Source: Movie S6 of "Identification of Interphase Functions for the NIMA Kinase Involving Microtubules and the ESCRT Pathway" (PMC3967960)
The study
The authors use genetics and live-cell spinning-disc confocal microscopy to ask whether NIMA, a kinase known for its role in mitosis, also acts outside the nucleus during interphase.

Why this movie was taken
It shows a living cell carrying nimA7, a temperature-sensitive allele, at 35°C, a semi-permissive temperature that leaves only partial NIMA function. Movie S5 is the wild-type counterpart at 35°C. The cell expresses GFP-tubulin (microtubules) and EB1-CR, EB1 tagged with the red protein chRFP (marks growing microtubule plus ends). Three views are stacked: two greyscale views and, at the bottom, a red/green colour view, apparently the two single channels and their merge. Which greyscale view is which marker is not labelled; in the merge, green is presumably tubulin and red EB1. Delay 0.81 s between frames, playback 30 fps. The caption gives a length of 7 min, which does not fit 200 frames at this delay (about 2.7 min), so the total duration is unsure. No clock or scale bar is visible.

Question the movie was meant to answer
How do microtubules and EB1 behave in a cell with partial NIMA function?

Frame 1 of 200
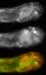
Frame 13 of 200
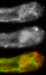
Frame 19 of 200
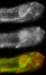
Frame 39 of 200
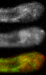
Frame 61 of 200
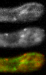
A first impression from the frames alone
The forward bias of EB1 movement is lost, with rearward tracks that begin near the tip. Seen: EB1 foci move rearward along one or other flank repeatedly (12-19, 52-74, 86-98, 165-182) while others move forward. The automatic tracking recorded in the summary gave 14 forward and 14 rearward here, against 20 and 2 in wild-type Movie S5, and rearward tracks starting near the tip occur only in this cell. Inference: either array polarity is mixed because ends turn at the apex, or microtubules start in the tip region. Both would misdirect motor traffic that normally relies on plus ends facing the apex. There is only one cell per genotype.

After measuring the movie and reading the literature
Microtubule ends grow backward in a NIMA-deficient cell
In the one mutant fungal tip cell shown, about half of the growing microtubule ends (10 of 21) travel away from the growing tip, against 2 of 33 in the one normal cell, which is real but is the effect the source paper itself reports (48% of tracks).

In a growing hypha of Aspergillus nidulans, microtubule plus ends mostly run toward the tip. The first reader saw that this bias is gone in a cell with weakened NIMA kinase. For the one cell shown, that is correct, and the source paper already says so.

Kymographs along both flanks show EB1 lines sloping rearward in the mutant, often beside forward lines on the same flank; the wild-type cell shows almost only forward lines. Rearward tracks were 10 of 21 in the mutant cell and 2 of 33 in the wild-type cell, and the contrast held over six detector settings. A measure without tracking agreed: 0.47 of motion energy is forward in the mutant, slightly below shuffled frames (0.50), against 0.83 in wild type; the last two mutant blocks lean mildly forward, 0.58 and 0.57. Opposite motion at once on one flank rules out drift.

The comets are probably growing ends. Tubulin trails the comet in 8 of 10 rearward tracks. That count alone is not significant (p = 0.11), but the mean exceeds all 15 time-shifted controls, and the test gives the expected answer for forward tracks in both cells. Sliding is not excluded without lattice marks.

The reader's claim that rearward tracks begin near the tip needs narrowing. Only 2 of 10 first appear within 1.5 um of the apex, and 5 of 10 beyond 5 um. No wild-type rearward track starts nearer than 6 um, so the near-tip class is absent there, but it is a minority here. Two episodes (frames 43-71 and 85-92) and curved tubulin at frames 143-160 suggest ends growing around the tip. Yet no comet could be followed over the apex, although the same plot shows this in Movie S4. Turning and sub-apical nucleation both remain untested.

The paper reports EB1 moving away from the tip in 48% of tracks (n = 56) in mutant cells with abnormal tips, and one-way movement in the five of ten with more normal tips. Fig 9 plots the contrast and draws the turning model; Figs 7 and 8 show comets rounding the tip when NIMA is in excess; and the text names this movie as the obvious example of growth around the tip. Rearward EB1 comets, some from the apical dome, also occur in ordinary Neurospora hyphae.

What is left is small: where rearward tracks begin. One cell, one plane, uncertain timing and no nuclear or nucleation marker cannot settle it. Mapping track starts against nuclei and gamma-tubulin in swollen and unswollen mutant tips would, and would also separate cell shape from kinase loss. As a discovery this scores low.

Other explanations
1. Nucleation or minus ends in or behind the tip region, for example at the spindle pole body of a nucleus near the tip: about 0.35, may coexist with turning. For: 5 of 10 tracks (5-8 of 10-15 over settings) first appear more than 5 um back; an EB1- and tubulin-poor region, nucleus or vacuole, lies at about x 9-13, y 15-16; tubulin converges near x 22-25 in frames 57-103 (viewed frames). Against: starts spread over x 8.6 to 40.4 rather than one point; no marker; a first detection is not necessarily an origin.
2. Sliding microtubules: about 0.1. Against: trailing tubulin and matched speeds. Two of 10 rearward tracks lacked the trailing excess. No lattice mark, so not excluded.
3. Tracking, drift or display artefact: under 0.03. Shuffles nearly empty, wild type 2 of 33 with the same code, opposite motion at once on one flank.
4. Cell shape: swelling lets ends turn, so shape rather than kinase loss is the direct cause. About 0.4 as a contributor; the paper's finding that more normal nimA7 tips are unidirectional fits this as well as its own view. Not separable in one cell.

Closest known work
PMC3967960 (source; passages and Figs 3, 7, 8, 9 opened): same movie, comparison and direction result. Left over: only a map of track starts in one cell.
PMC3741187 (passages opened): Neurospora EB1 homologue; comets mainly apexward, with retrograde comets including some from the apical dome in ordinary hyphae. Same behaviour without a NIMA defect; other species, minority class.
PMC5552743 (passages opened): Arabidopsis NEK6 loss causes microtubule waving and distortion; same kinase family, different array, no direction reversal in the passages read.
PMC4739764 (search abstract only): mixed polarity in young Drosophila axons; an analogy only.

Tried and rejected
Drift and repeated frames: rejected. Chance linking: shuffles nearly empty for S6 and S5, but up to 17 tracks for S4 at loose settings, and S4 comets outrun the linking limit, so S4 counts are not used. Apical hand-over from flank to flank: not found in S6 although visible in S4. Trailing tubulin: kept, but the rearward sign count is only 8 of 10, p = 0.11. Starts clustered at one organising centre: not seen. Loss of bias at all times: the two last 40-frame blocks are mildly forward (0.58, 0.57). Slower EB1 in nimA7 (0.5 against 0.74 px/frame): not pursued, since caption times conflict and there is one cell each.

